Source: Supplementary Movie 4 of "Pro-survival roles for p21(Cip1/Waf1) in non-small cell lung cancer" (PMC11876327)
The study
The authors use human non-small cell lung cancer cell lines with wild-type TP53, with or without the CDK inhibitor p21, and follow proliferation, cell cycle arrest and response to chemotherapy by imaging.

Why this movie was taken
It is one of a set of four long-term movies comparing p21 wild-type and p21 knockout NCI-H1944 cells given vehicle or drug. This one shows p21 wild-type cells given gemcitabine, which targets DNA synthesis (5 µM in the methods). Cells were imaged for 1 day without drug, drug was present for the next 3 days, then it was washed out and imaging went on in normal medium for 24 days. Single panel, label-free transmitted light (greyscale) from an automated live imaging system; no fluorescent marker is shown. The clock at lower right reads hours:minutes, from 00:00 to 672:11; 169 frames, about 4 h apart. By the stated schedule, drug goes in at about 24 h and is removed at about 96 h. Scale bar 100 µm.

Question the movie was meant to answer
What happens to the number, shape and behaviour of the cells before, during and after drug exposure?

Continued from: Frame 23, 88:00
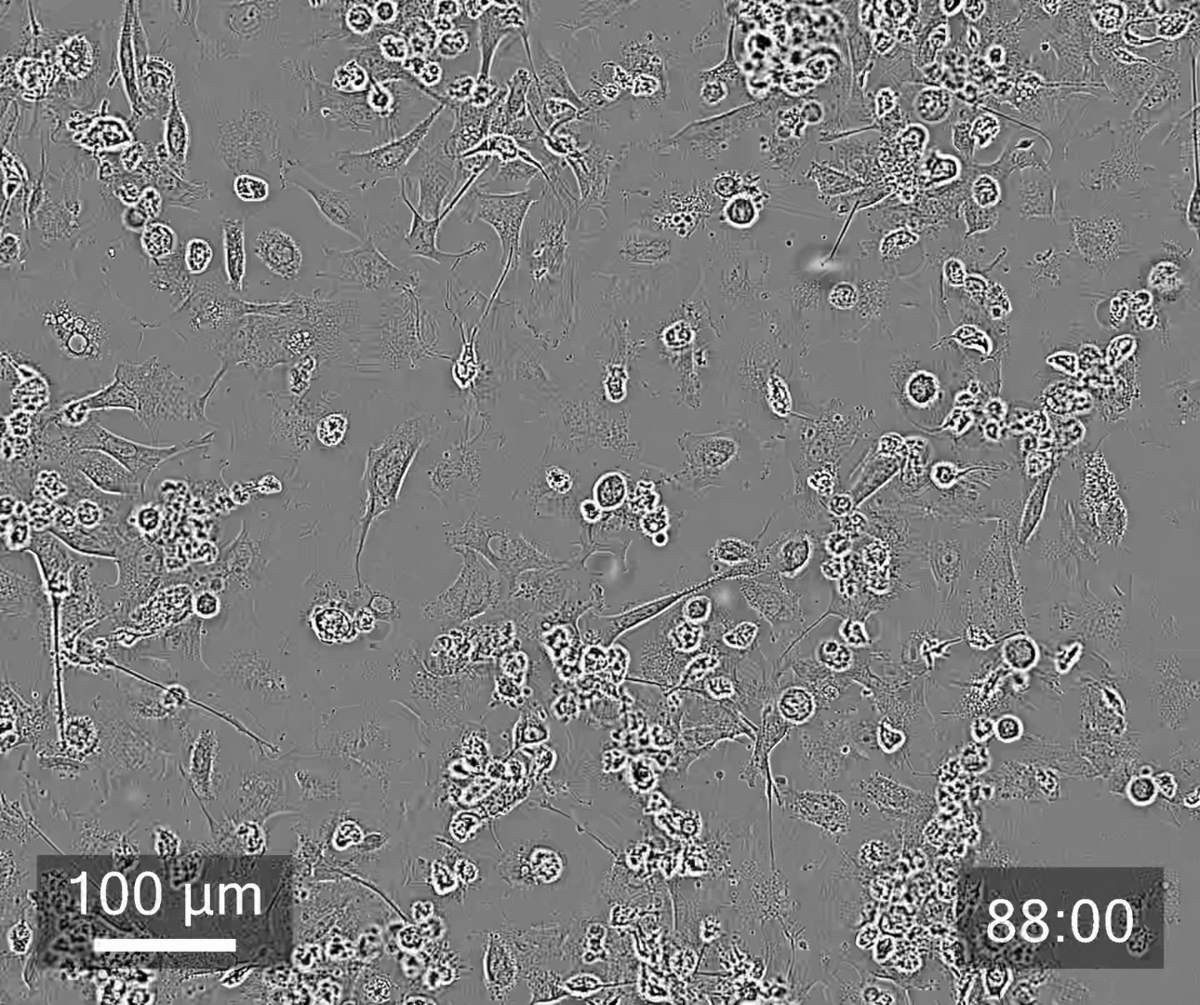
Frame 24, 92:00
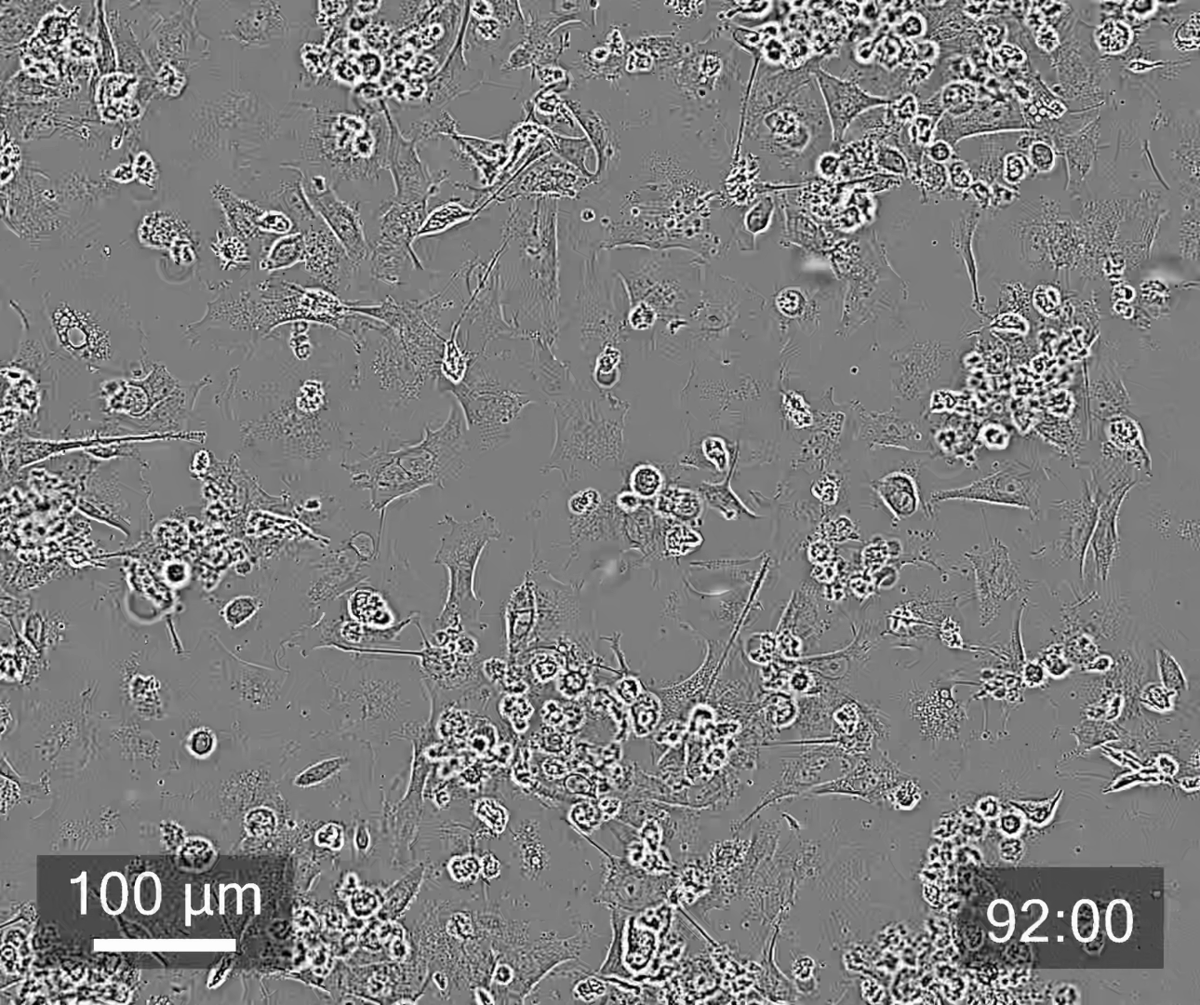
Near the end of drug exposure, after about 68 h, the attached survivors are gathering the rounded cells into fewer, denser aggregates while the attached layer itself thins. Scattered groups on the right have packed into one compact mass, another has formed at the left edge, and the clumps below the centre have broadened as the chain beneath them broke up. The lower-right column has bent into an arc, leaving more apparently bare substrate alongside. Crawling neighbours and adhesion between rounded cells probably shape the clumps, but cells have also kept leaving the layer: rounded cells now cover over one and a half times the area they did at 68 h, and spread cells fill only about two-thirds of the space between clumps, down from more than 90% at 60 h.

Survivors still rebuild their tension-bearing shapes within 4 h: at the left edge the earlier long processes have given way to a single straight one of about 145 µm, while another of about 100 µm now rises beside a deeply curved cell edge near the centre. Flat cells with clear nuclei persist below it. To the right, a vesicle-filled cell bulges with round vacuoles but remains attached, suggesting stress or engulfed material. I see no clear division.

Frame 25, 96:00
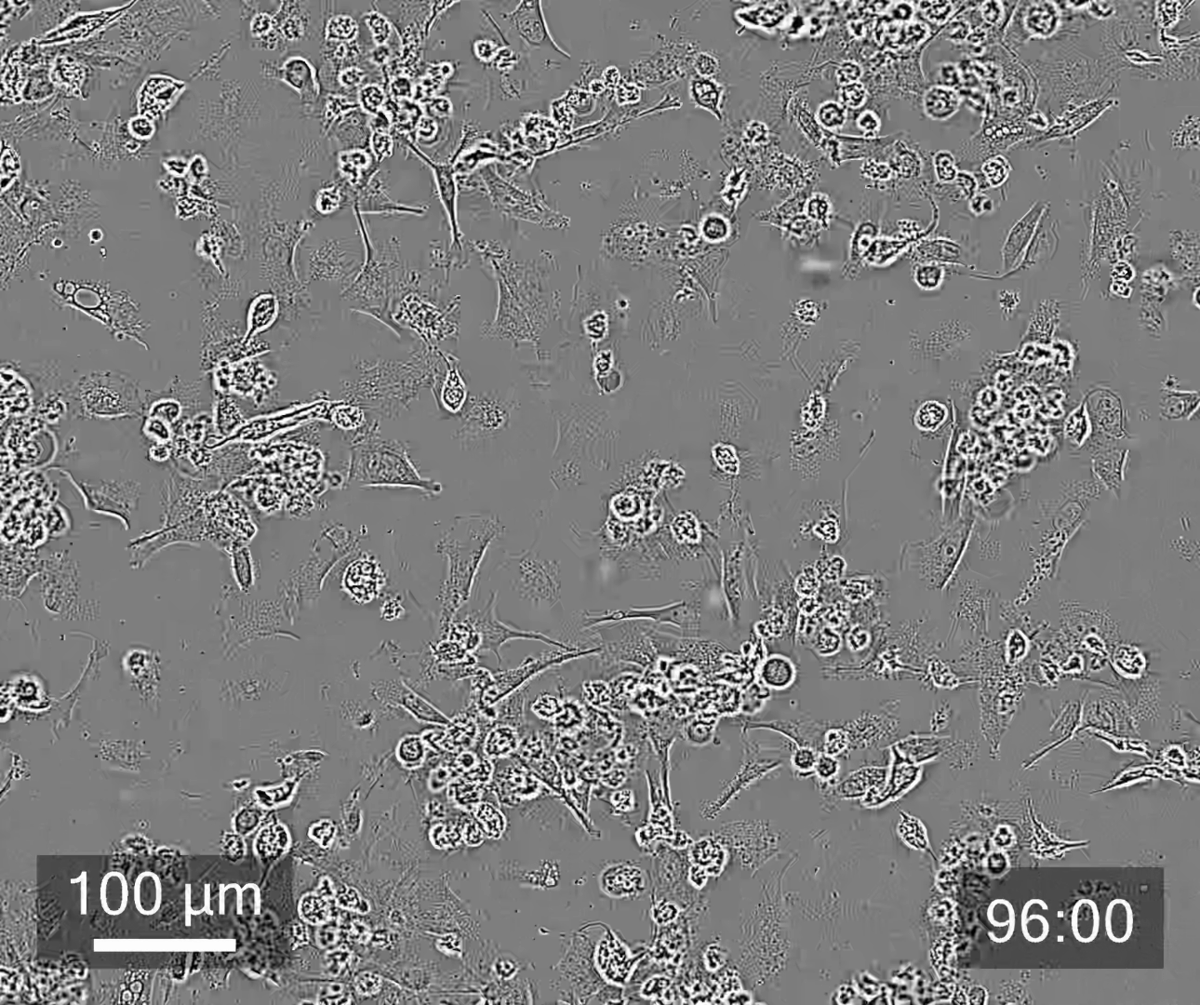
At about 72 h of drug, the scheduled washout, the attached survivors are still crawling and herding the rounded cells, and the layer keeps thinning without any sudden collapse: spread cells now fill only a little over half of the space between clumps. Near the left edge, loose rounded cells have packed into a dense mass over flat cells. A thick, elongated cell of roughly 100 µm now lies against it where the long straight process had been, and may be the same cell after contracting. The lower-right arc has straightened into a column, with its branched end cell now separate and sharply angular.

The vacuolated cell at the left has stretched out and keeps a large, smooth vacuole but fewer small vesicles, perhaps through fusion, so it can still change shape. A smooth round cell about 25 µm across has appeared beside the central clumps; swelling or mitotic entry are both possible. I see no clear division.

Washout may not bring quick recovery: gemcitabine already in DNA remains there, and in other cancer cells high doses hold the cycle in early S phase for days before death (PMC5620209).

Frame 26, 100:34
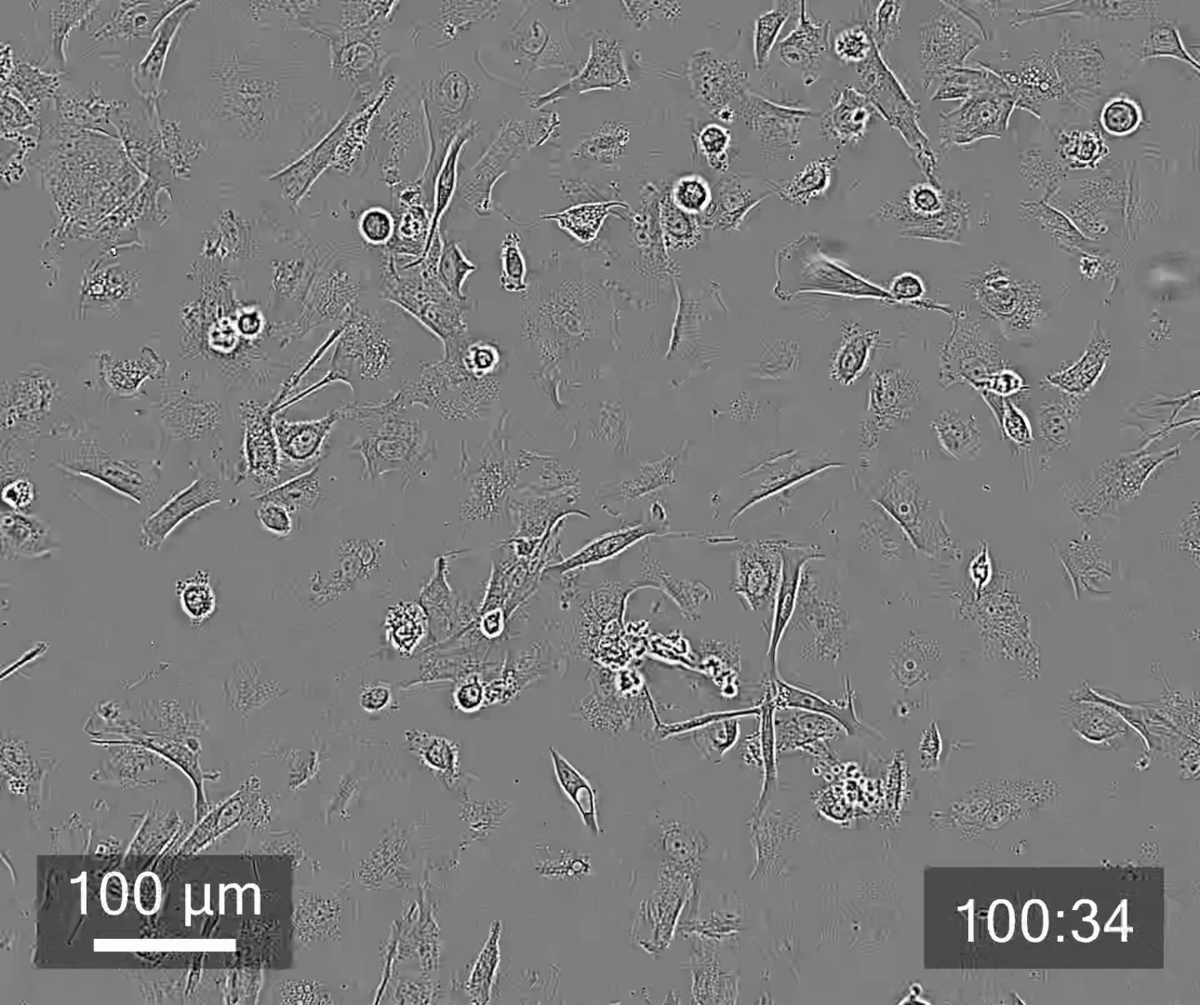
The scheduled washout has stripped away most of the weakly attached, rounded cells, exposing the survivors of 72 h of gemcitabine. Nearly all the large clumps vanish between these two frames after days of persistence, while spread cells still fill about the same share of the uncovered substrate, a little over half. Medium exchange therefore probably detached the clumps, rather than a sudden burst of death or recovery. Their removal supports the view that most were dead, dying or barely attached.

The remaining cells are mostly broad, flat and separated by apparently bare substrate, many with a clear nucleus and prominent nucleoli. Others are spindle-shaped, with long processes meeting below the centre, so adhesion and tension survive. This is consistent with p21-supported arrest, though shape cannot prove it. One slender cell carries a large smooth vacuole, and a few round cells remain, possibly mitotic or dying. Individual cells are hard to match across the washout, since survivors move and change shape a great deal in over 4 h.

The nearly continuous layer of about 60 h had thus been thinning for a day and a half during drug exposure; the washout revealed that loss rather than causing it.

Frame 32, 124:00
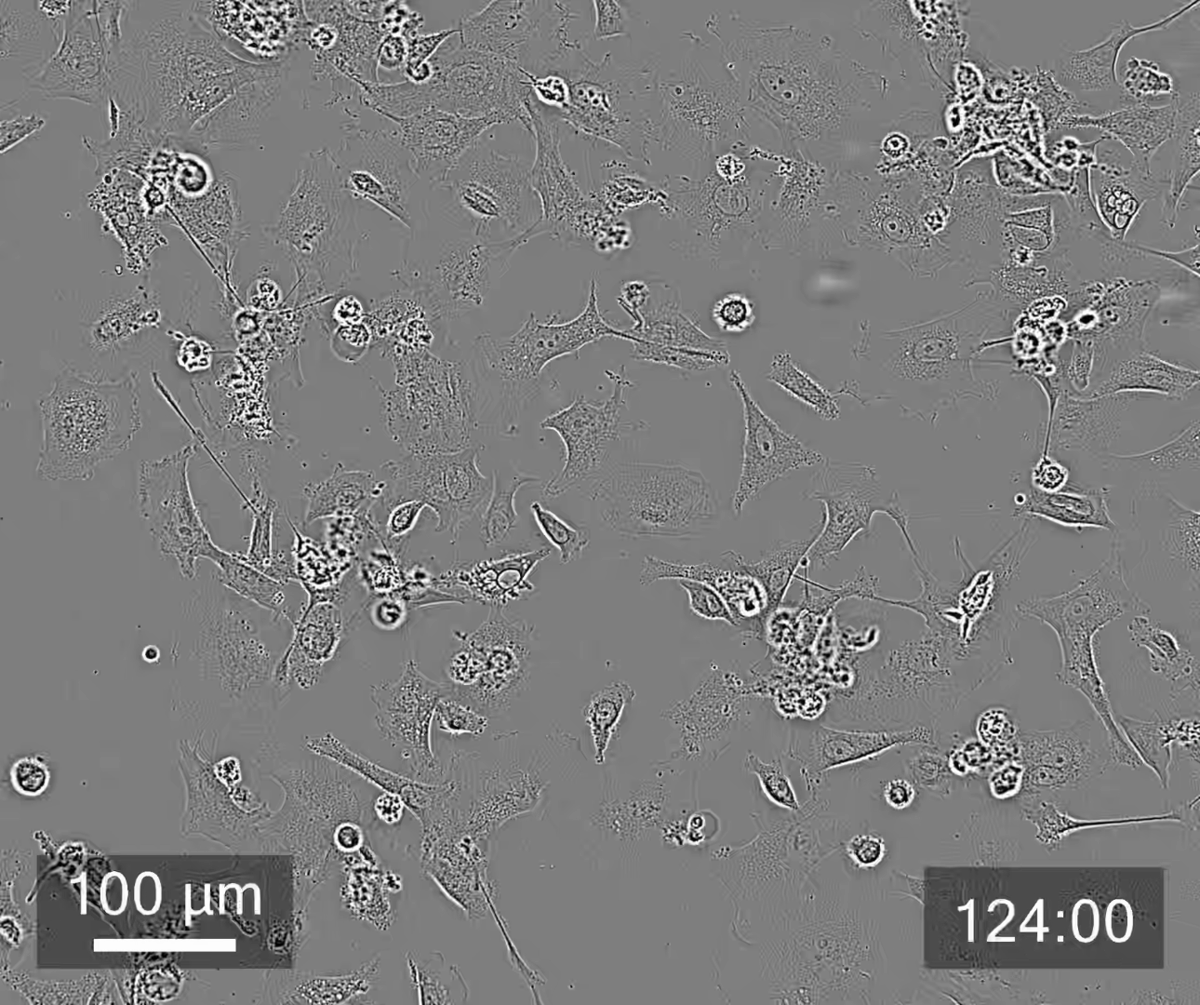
Removing gemcitabine has not brought visible recovery in the first day or so: cells keep rounding up, probably dying, while the attached cells stay sparse and flat. New clumps build up gradually. One toward the upper right is distinct by about 112 h, another left of centre by 120 h, and the aggregate below centre persists and enlarges. Mobile neighbours probably gather cells that were already round, but the return of so many clumps after the washout suggests continuing detachment. Delayed death fits DNA damage that outlasts the drug.

Many survivors now look broader, with clear nuclei and nucleoli, consistent with growth during a p21-supported arrest. They still migrate and pull out long processes that change within 4 h, so arrest has not stopped movement. A flat cell beside the lower-right clump seems to have two nuclei, from failed division or overlapping cells. I see no clear division, and bare substrate is not being refilled.

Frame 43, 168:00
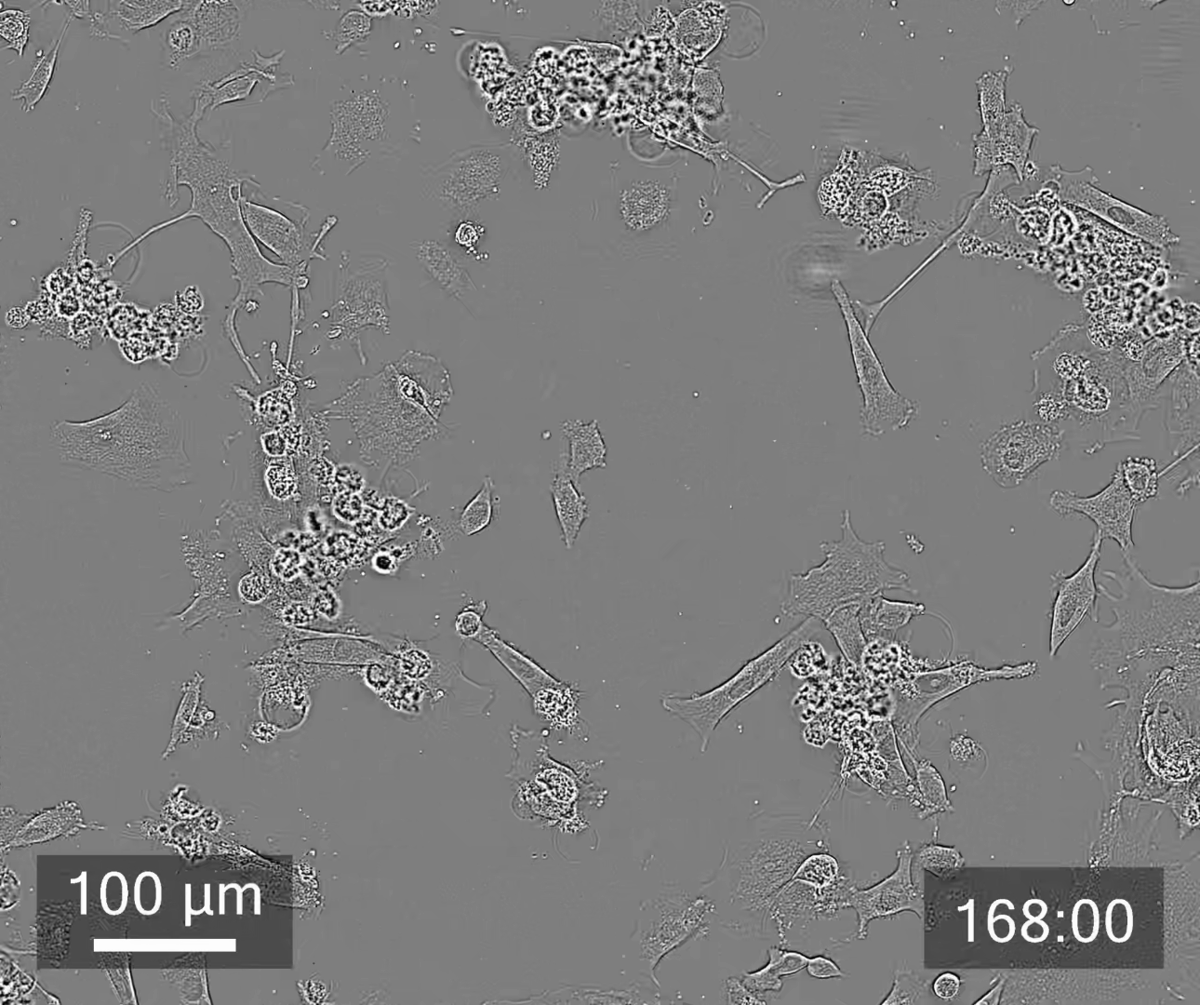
Three days after washout the attached population is still shrinking, so cell loss is outpacing any recovery. Rounded cells have gathered into a few large aggregates, the upper and right-hand ones mostly packed by about 152 h, and the centre of the field is now largely bare. Thin, pale spheres bulge from several clumps, probably ballooned membrane on dying cells. Continued loss fits damage from gemcitabine retained in DNA, although some cells may have crawled out of view or lie beneath clumps.

Survivors still spread and pull. Many are now spindle-shaped or branched, and beside the upper-right aggregate a process of roughly 100 µm reaches toward a lone elongated cell. Their shapes change within hours, so motility outlasts the apparent block to proliferation. A very broad cell at the right edge, filled with granules around a dense swirl, suggests continued enlargement or engulfed material.

Near the bottom edge, small, smooth cells lie in a short chain close to a round cell. They could be cycling cells, but I see no clear division.

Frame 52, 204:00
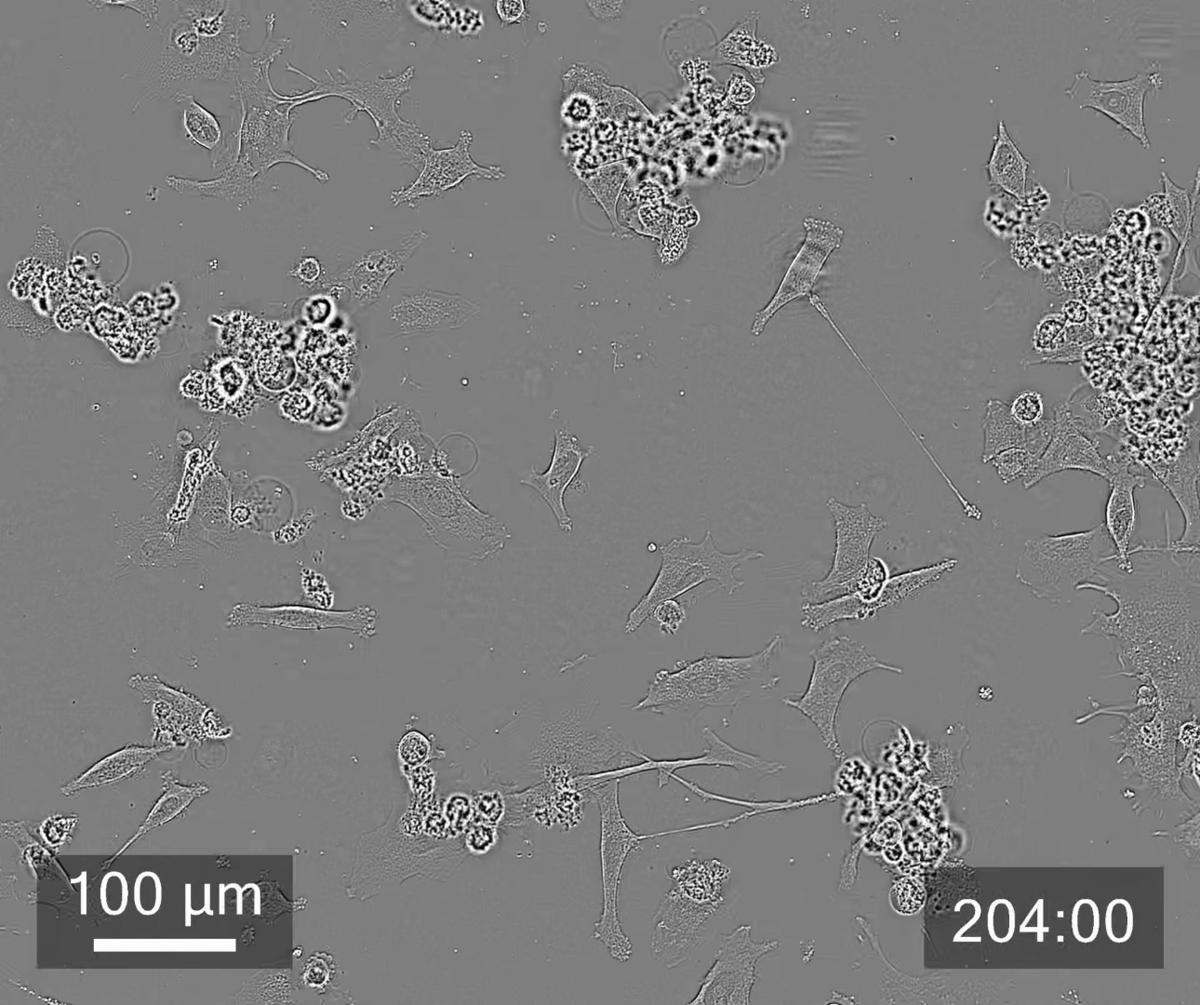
Four to five days after washout, the survivors are holding on and crawling, but not repopulating the dish. I see no clear net change in attached cells over these 36 h and no clear division, so loss may be slowing while the centre stays largely bare. That fits lasting arrest, with p21 a plausible contributor. The small smooth cells near the bottom edge have not founded a visible colony, weakening my suggestion that they were cycling.

Motility remains strong. Right of centre, a cell has crawled away on a broad front while its rear apparently stayed anchored, drawing out a thin tail of nearly 200 µm between 200 and 204 h; protrusion continues, but rear release lags. The chain left of centre compacted by 176 h and then moved about 75 µm toward the stationary left-edge aggregate, so attached cells probably hauled it. The right-hand aggregate has grown, through gathering, further rounding or both. Beside it, a very broad, granular survivor remains spread with spiky protrusions.

